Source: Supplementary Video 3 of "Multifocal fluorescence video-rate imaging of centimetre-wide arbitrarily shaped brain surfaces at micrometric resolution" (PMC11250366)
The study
The authors build MFIAS (called SMART in the video caption), a wide-field fluorescence method for curved surfaces. A spinning disc of glass plates of different thickness shifts the focus during each exposure, while a micromirror device selects which regions are lit at each depth. They try it on the dorsal cortex of live mice.

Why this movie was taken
To compare MFIAS with a conventional macroscope and show local views. The mouse is an awake Rasgrf2-2A-dCre;Ai148D animal expressing the calcium indicator GCaMP6f (shown in grey, brighter when calcium rises), mainly in layer 2/3 neurons. Activity is spontaneous, recorded at 10 Hz. Early frames: MFIAS ON left, MFIAS OFF right; whole view above, yellow-boxed area enlarged below. Late frames: one whole view with blue, yellow and red boxes enlarged; the caption says local views are from SMART, although the ON/OFF labels remain. Printed clock: 00:00 in the first frame, 00:10 in the last, probably min:s; whether it restarts between sections is unclear. Scale bars 1 mm (whole), 100 µm (local).

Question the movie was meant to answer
How does GCaMP6f signal appear across the cortex and in local areas over time, with MFIAS on and off?

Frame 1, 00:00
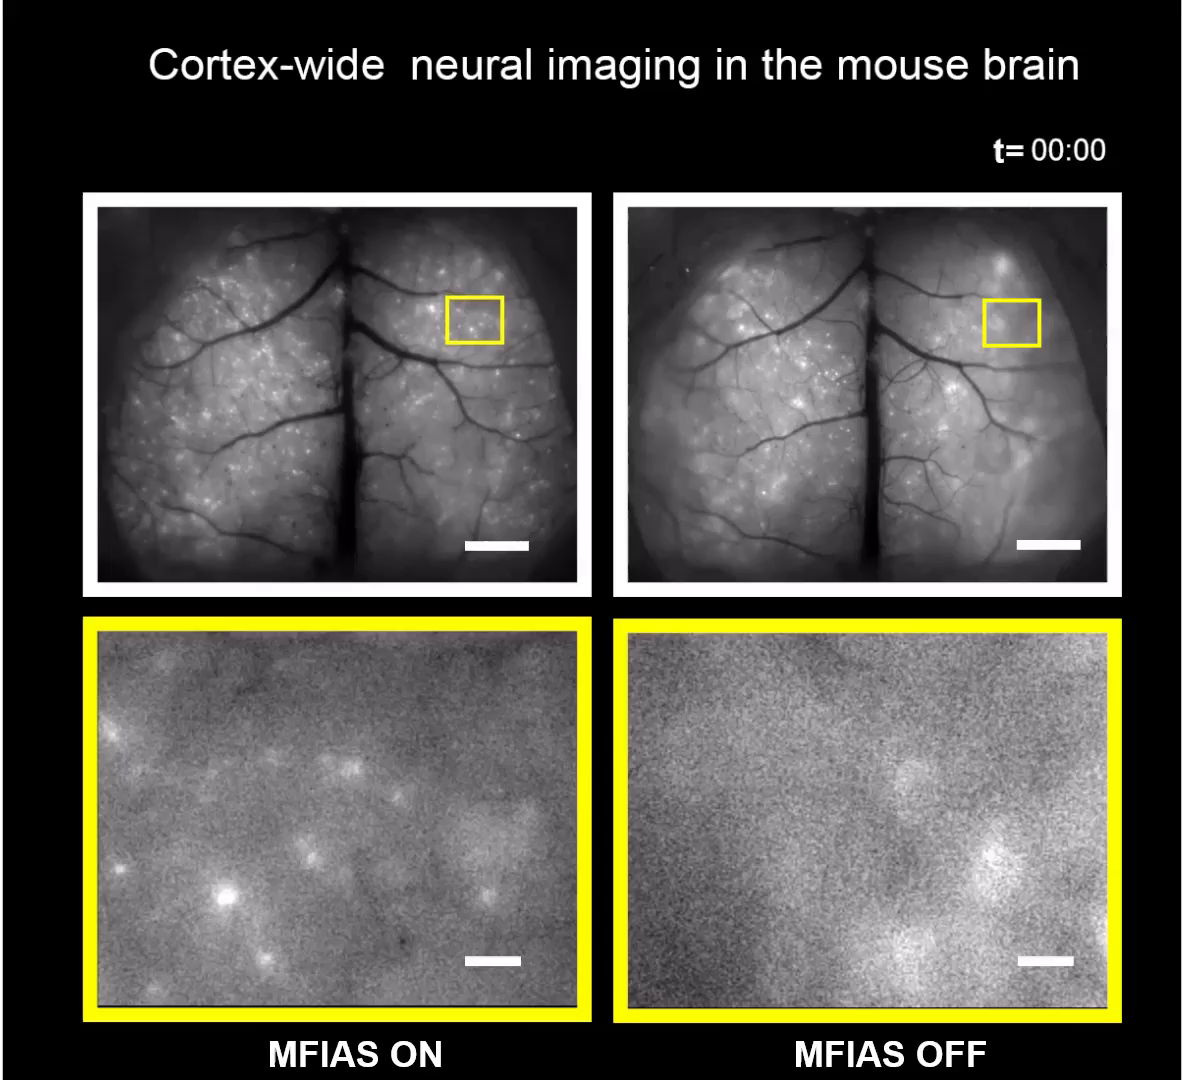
The dorsal cortex of an awake mouse is working spontaneously, with its two hemispheres on either side of the dark midline sinus and the veins that drain into it. The vessels look dark because haemoglobin absorbs light and blood carries no GCaMP6f. The sensor is mainly in layer 2/3 neurons, largely excitatory cells that link cortical areas within and across hemispheres. When such a neuron fires, voltage-gated channels admit calcium, which binds GCaMP6f and brightens it within tens to hundreds of milliseconds; pumps and exchangers then clear the calcium. At 10 Hz, the recording should follow these transients but not resolve individual spikes within a burst.

At this moment, many small bright sources, probably somata with high calcium or strong expression, are scattered over both hemispheres above a diffuse glow from neuropil and out-of-focus cells. One frame cannot separate firing from steady brightness. In the lateral boxed area, MFIAS ON shows compact, separate spots, the brightest about 40 µm wide and so broader than a typical soma, probably because tissue scatters light. The enlarged MFIAS OFF area is not the box drawn above it: its pattern fits lateral cortex of the opposite hemisphere. The cortex probably curves out of focus there, so the broad patches need not mean synchronous population activity. The experiment asks whether individual neurons can be followed across this curved sheet.

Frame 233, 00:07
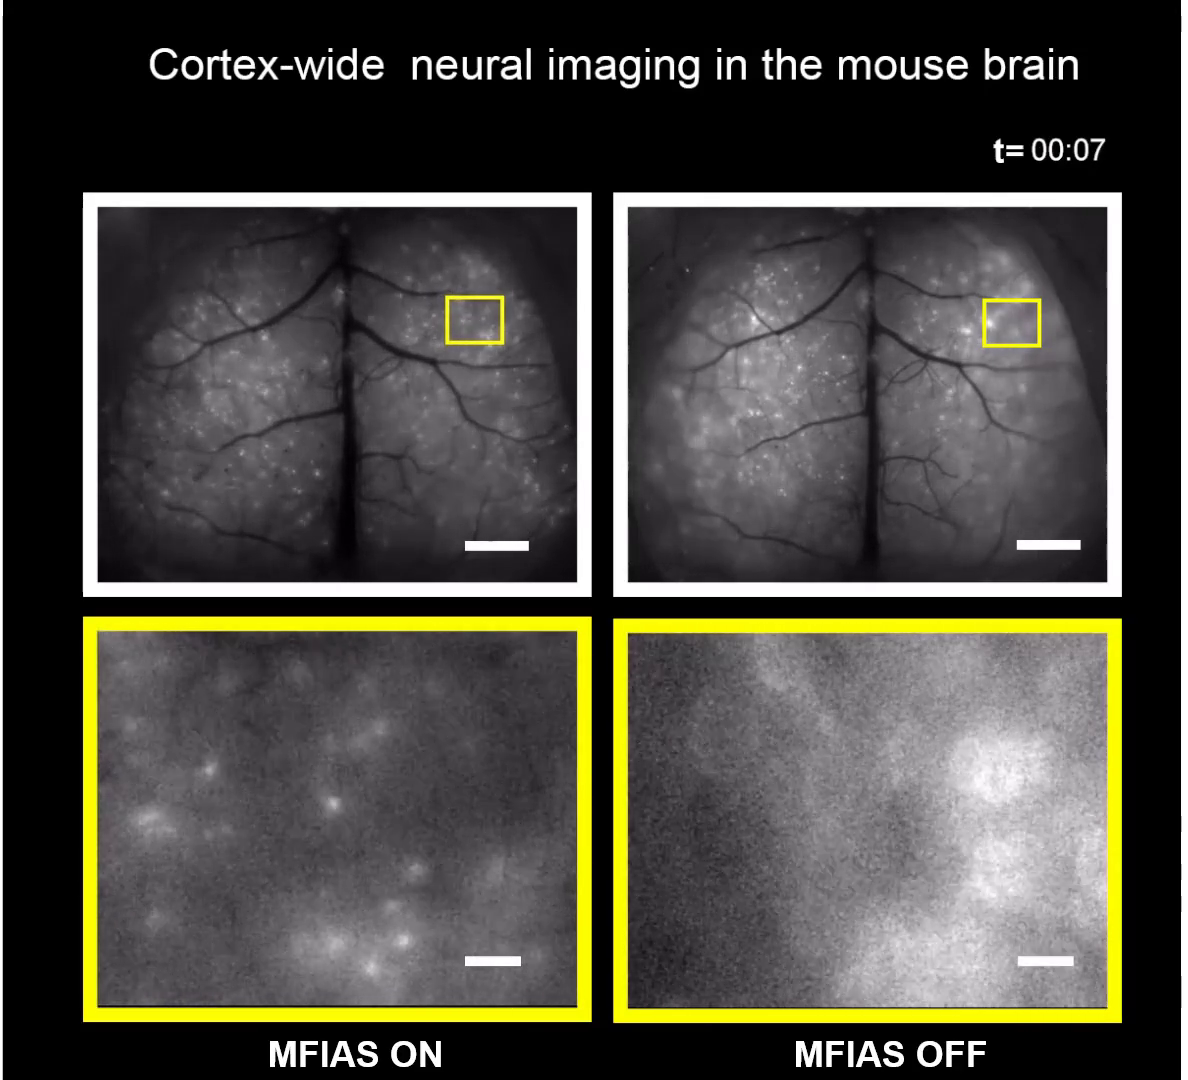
Layer 2/3 neurons are taking turns being active, while both hemispheres also swell and fade together. In the MFIAS ON box, the brightest neuron at 00:00 is still lit a second later, then fades; others light near the medial edge, many are bright around 00:03, few at 00:04, and a different group glows by 00:07. This turnover settles the earlier doubt: much of the brightness reflects changing calcium, probably from brief bursts, rather than fixed expression. Under MFIAS ON, GCaMP6f over both hemispheres rises by about a quarter at 00:03 and again at 00:05 to 00:06. Many cells and their neuropil therefore probably share some input, perhaps changing arousal, which the movie does not measure. A slower decline, clearest under MFIAS OFF, could be photobleaching, less activity or altered blood absorption.

With MFIAS OFF, single sources in the opposite hemisphere's lateral cortex flash as discs or rings about 100 µm wide, far larger than a soma. These are probably individual defocused neurons, which overlap into false "population" patches.

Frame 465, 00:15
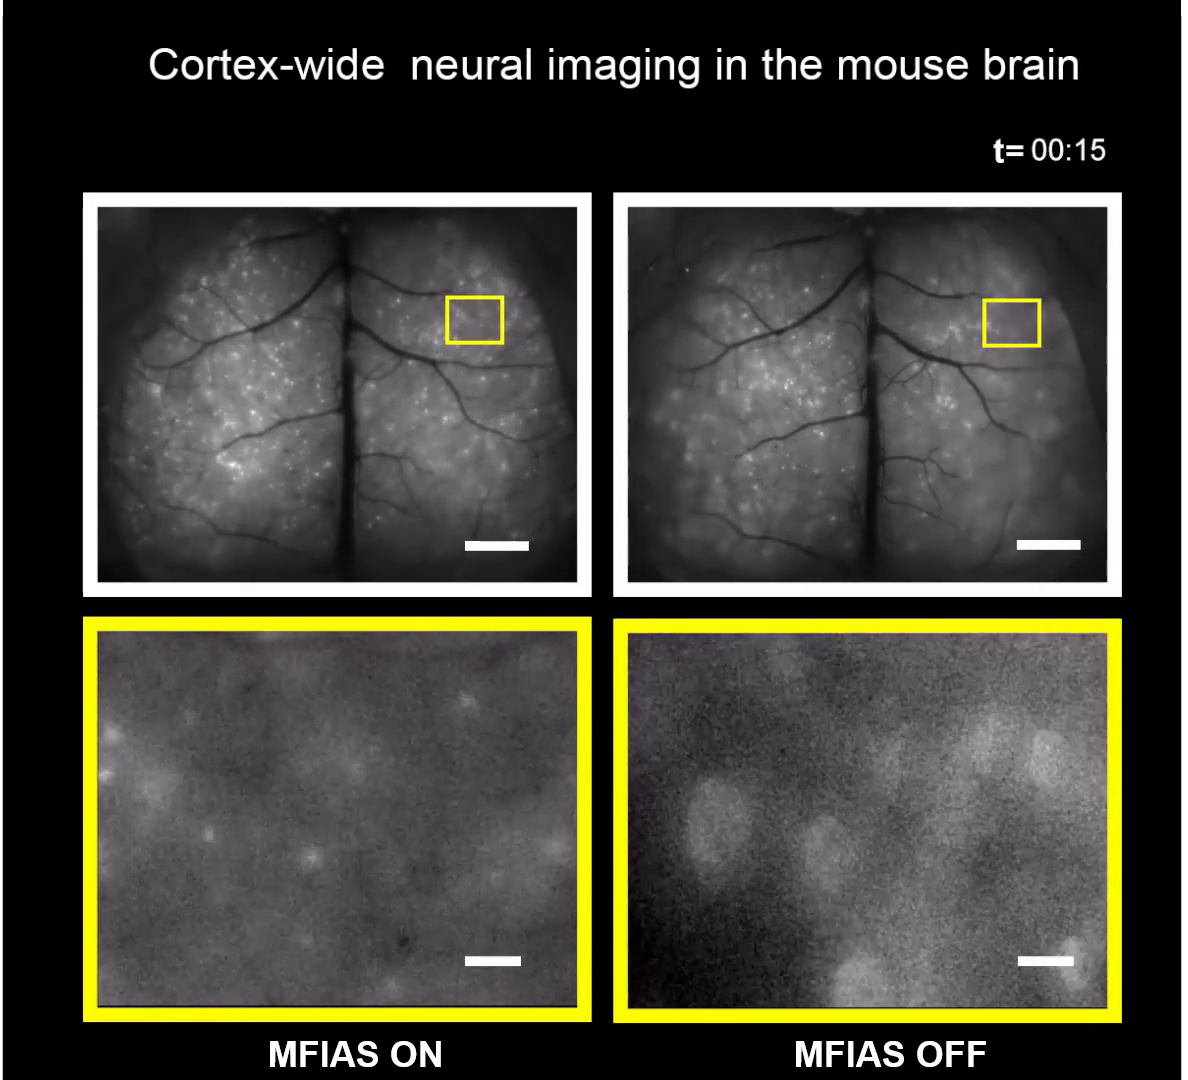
Layer 2/3 under MFIAS OFF passes through a strong broad surge, while weaker waves and single-cell turnover continue under MFIAS ON. With MFIAS OFF, GCaMP6f fluorescence rises over both hemispheres by more than half within about half a second at 00:08 and has largely subsided by 00:09 to 00:11. Such a fast, bilateral rise probably reflects many neurons and their neuropil driven together, perhaps by an arousal or movement signal shared through neuromodulatory, thalamic and callosal input. As it builds, the midline sinus narrows from about 170 to 90 µm and a bright strip appears along its posterior part. The sinus stays narrow through 00:13, so a pressure change or brain movement probably came with the surge and outlasted it.

The MFIAS ON cortex is dim at 00:08 and rises at 00:09, 00:12 and 00:14 instead, so the two recordings were not simultaneous. In its box, many neurons light at 00:12 and fewer remain late in 00:13. At 00:15 the box stays quiet while the opposite hemisphere has many active cells, including a tight cluster, so recruitment is regional. With MFIAS OFF, separate discs emerge once the glow falls; two near-matching discs at 00:11 and 00:15 may be the same neurons firing again.

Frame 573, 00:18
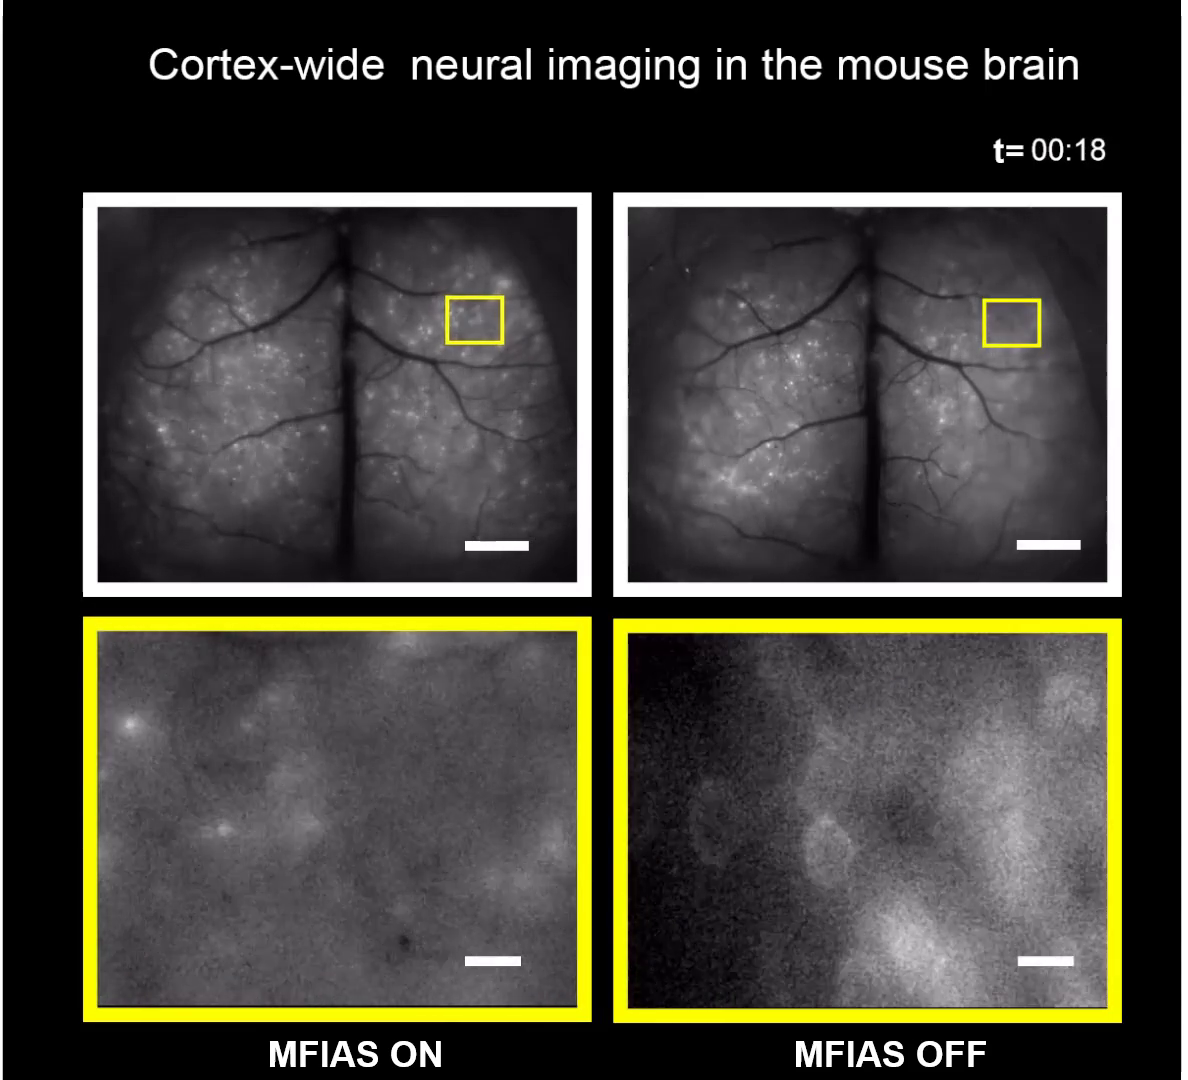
Individual layer 2/3 neurons are being recruited again within seconds, rather than each taking a single turn. With MFIAS OFF, the two defocused discs seen at 00:15 fade, then return at the same places at 00:18, which strengthens the idea that these are the same neurons. Their balance has changed: the two were similar at 00:15, but one is far brighter at 00:18. A uniform rise in tissue brightness would not do that, so each cell is probably firing to its own degree. The surrounding glow rises with them, perhaps through shared local input. Both shrink to faint rings within a second, as expected when firing stops and calcium is cleared from GCaMP6f.

In the MFIAS ON box, several neurons light at 00:16, including a very bright one at the lateral edge, and dim by 00:17. A small, mostly different set is active at 00:18. In the opposite hemisphere, the tight cluster of 00:15 has also gone, so that regional recruitment was transient.

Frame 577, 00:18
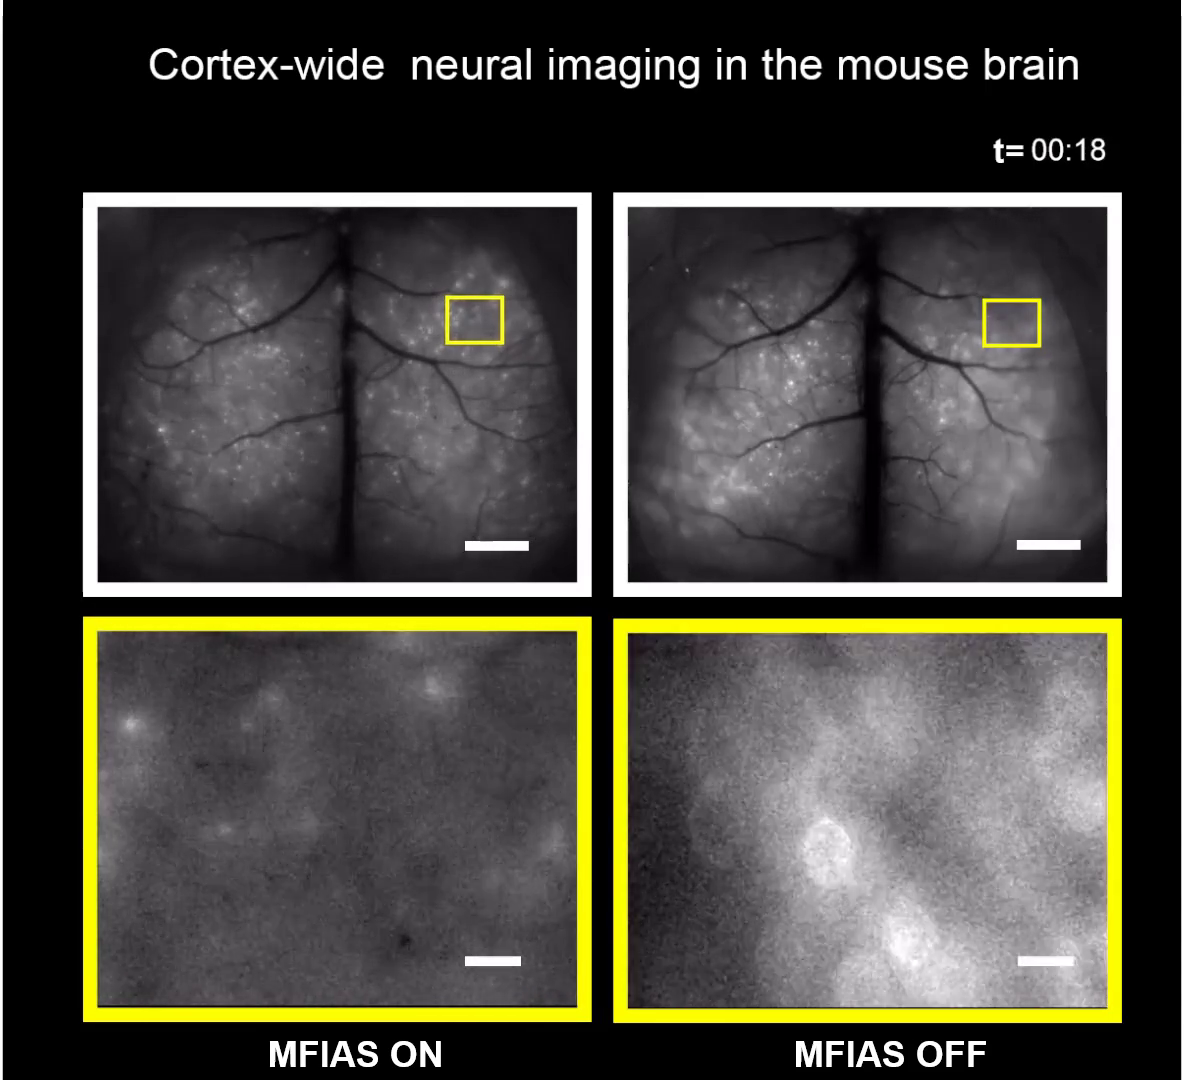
Layer 2/3 under MFIAS OFF brightens broadly within the same clock second, just as the brain's surface and its large veins change. In about a tenth of a second the midline sinus widens from about 330 to 450 µm and darkens, and the large veins thicken, which points to brain movement or a pressure change. GCaMP6f signal rises at once in the lateral cortex of both hemispheres. In the enlarged OFF area, one of the two neurons that had faded to a ring becomes a bright disc and a second source beside it brightens, while the other ring is lost in the glow. Renewed firing, with calcium reloading GCaMP6f, could do this, but the tissue around the disc brightens nearly as much as the disc itself. The frame cannot separate shared drive to cells and neuropil from a focus shift, and arousal or movement could produce both.

In the MFIAS ON box, the neuron near the medial edge stays lit, two central cells dim and another brightens elsewhere, without a general rise. Sparse turnover therefore continues there.

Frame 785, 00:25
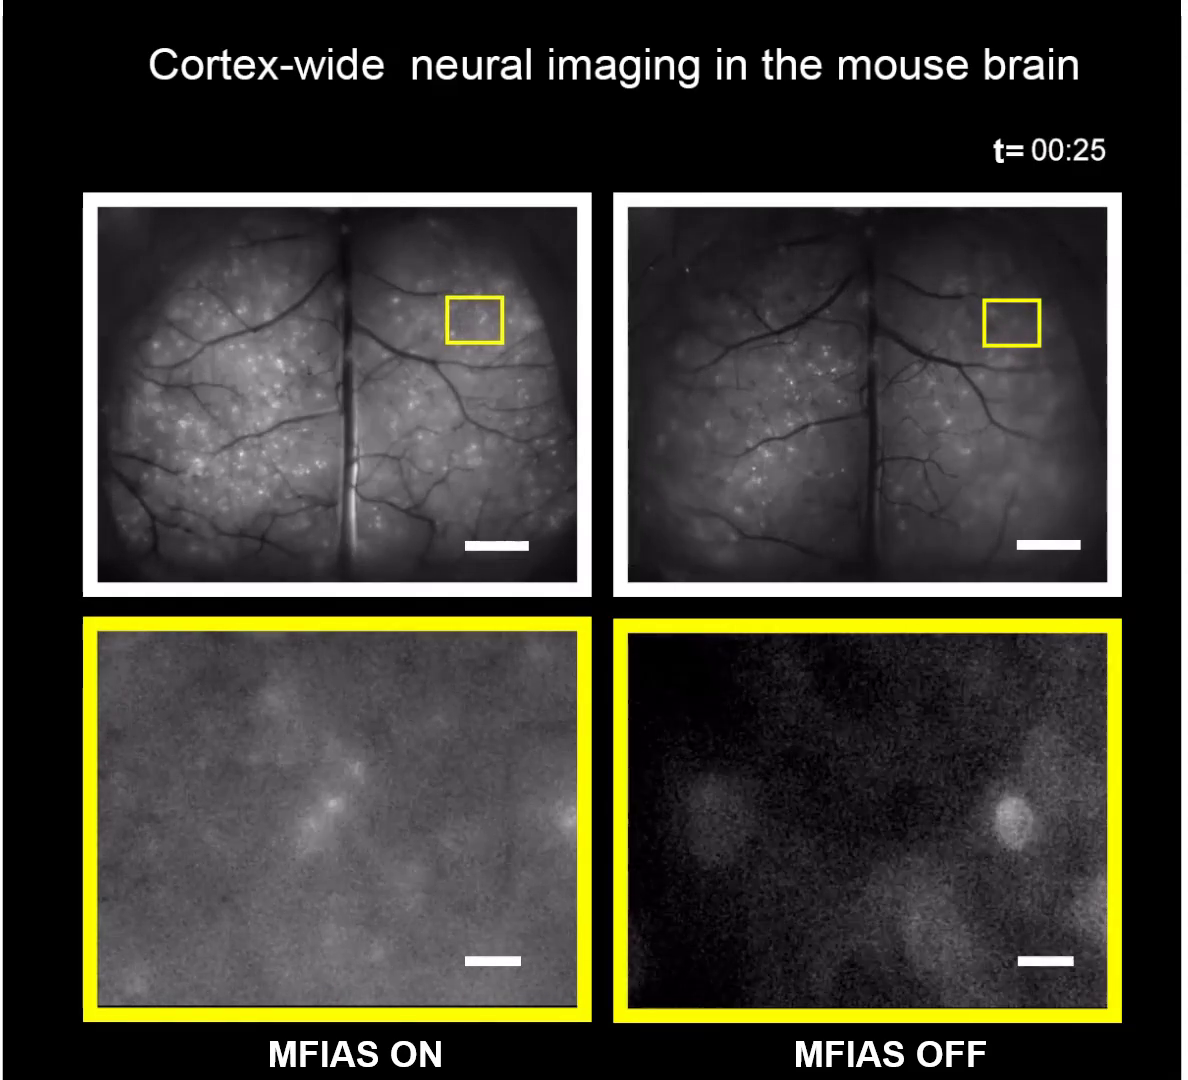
Layer 2/3 passes through a series of broad surges in both recordings. With MFIAS OFF, the rise that began at 00:18 peaks at 00:19 and lights many overlapping discs in the enlarged area, collapses by 00:21 and partly returns at 00:22; different defocused discs then stand out as the glow falls. Under MFIAS ON, GCaMP6f brightens across both hemispheres at 00:20 and more strongly at 00:23, highest in the hemisphere opposite the box. It falls back around 00:24 and has risen again before 00:25. Such pulses suggest repeated drive to somata and neuropil, probably related to arousal or movement. Within the box, one medial neuron stays bright from 00:21 to 00:23, then fades through 00:24. That outlasts a typical single GCaMP6f transient, so it probably fired repeatedly. Its neighbours change meanwhile, and by 00:25 a small central group glows instead.

The ON midline sinus narrows with each of these later pulses, and a bright posterior strip appears; the OFF sinus narrows separately, from about 310 to 140 µm, by 00:22. Pressure changes or brain movement could do this. Reduced blood absorption may add to the ON brightening, and the bright strip is not evidence of firing.

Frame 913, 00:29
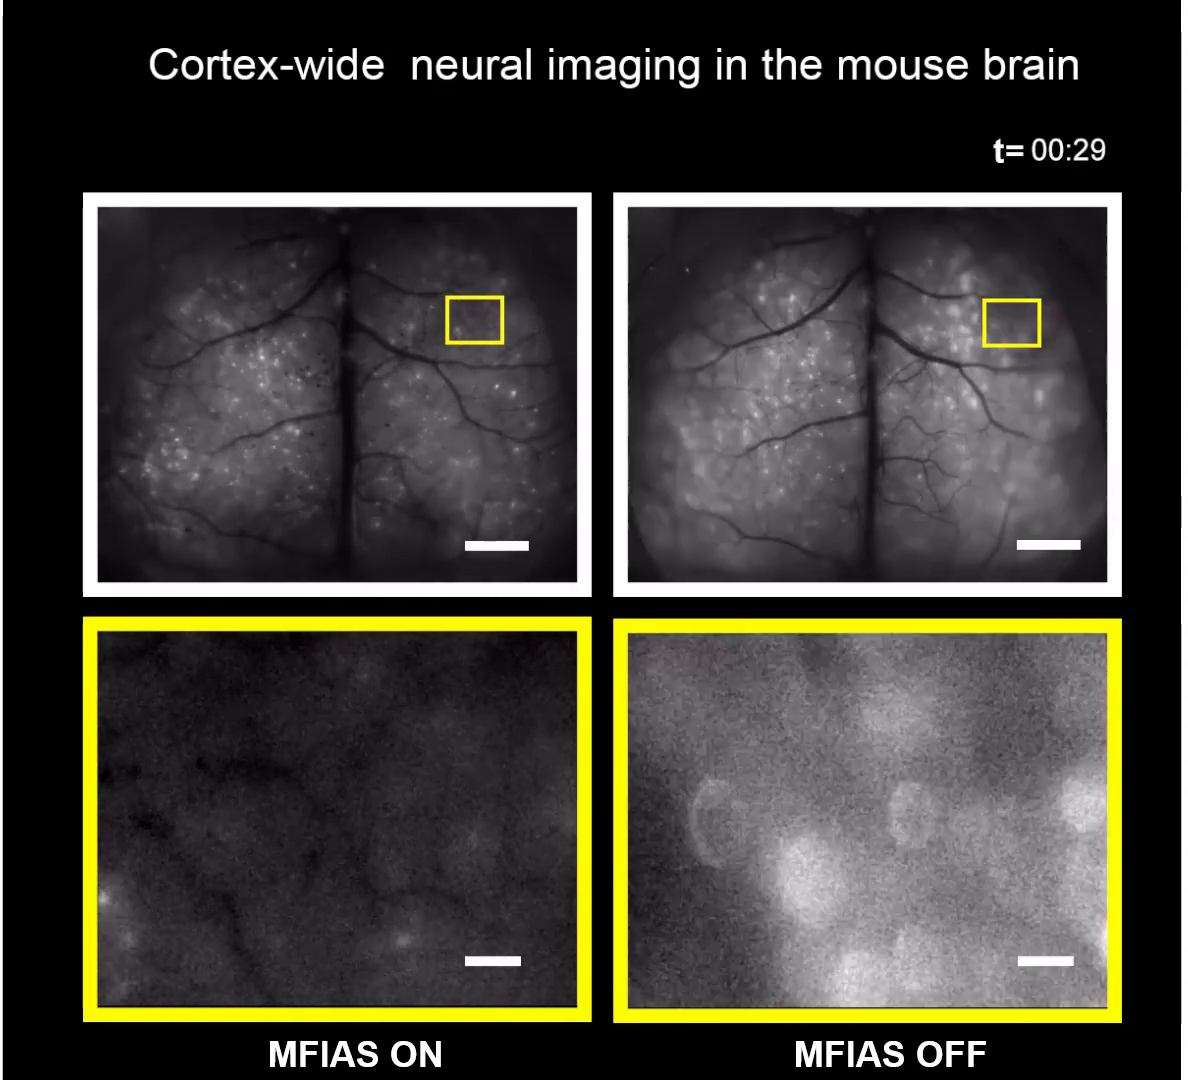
Layer 2/3 leaves one surge and enters another, in opposite recordings. Under MFIAS ON, GCaMP6f stays high into 00:26, then falls by 00:27, probably as shared drive ends and calcium is cleared. The sinus darkens and widens again and its bright posterior strip goes, so movement or blood changes probably accompanied that surge. Single cells outlast it: in the box, one neuron peaks at 00:27 as the glow falls, then fades over about a second. At 00:28 the medial cortex of the opposite hemisphere brightens while the box stays dim, so recruitment is regional again.

With MFIAS OFF, three neurons in the enlarged area keep separate schedules. The medial one glows until 00:28, the middle one fires at 00:27 and again at 00:29, and the lateral one peaks between and decays to a ring. Then, within the 00:29 second, both hemispheres brighten together and new, softer discs light up, possibly deeper cells blurred by scattering. The lateral neuron remains a ring, so even a broad surge recruits cells selectively. The OFF sinus is already fairly narrow and changes little, at about 170 to 220 µm, which favours a neural origin for this rise.

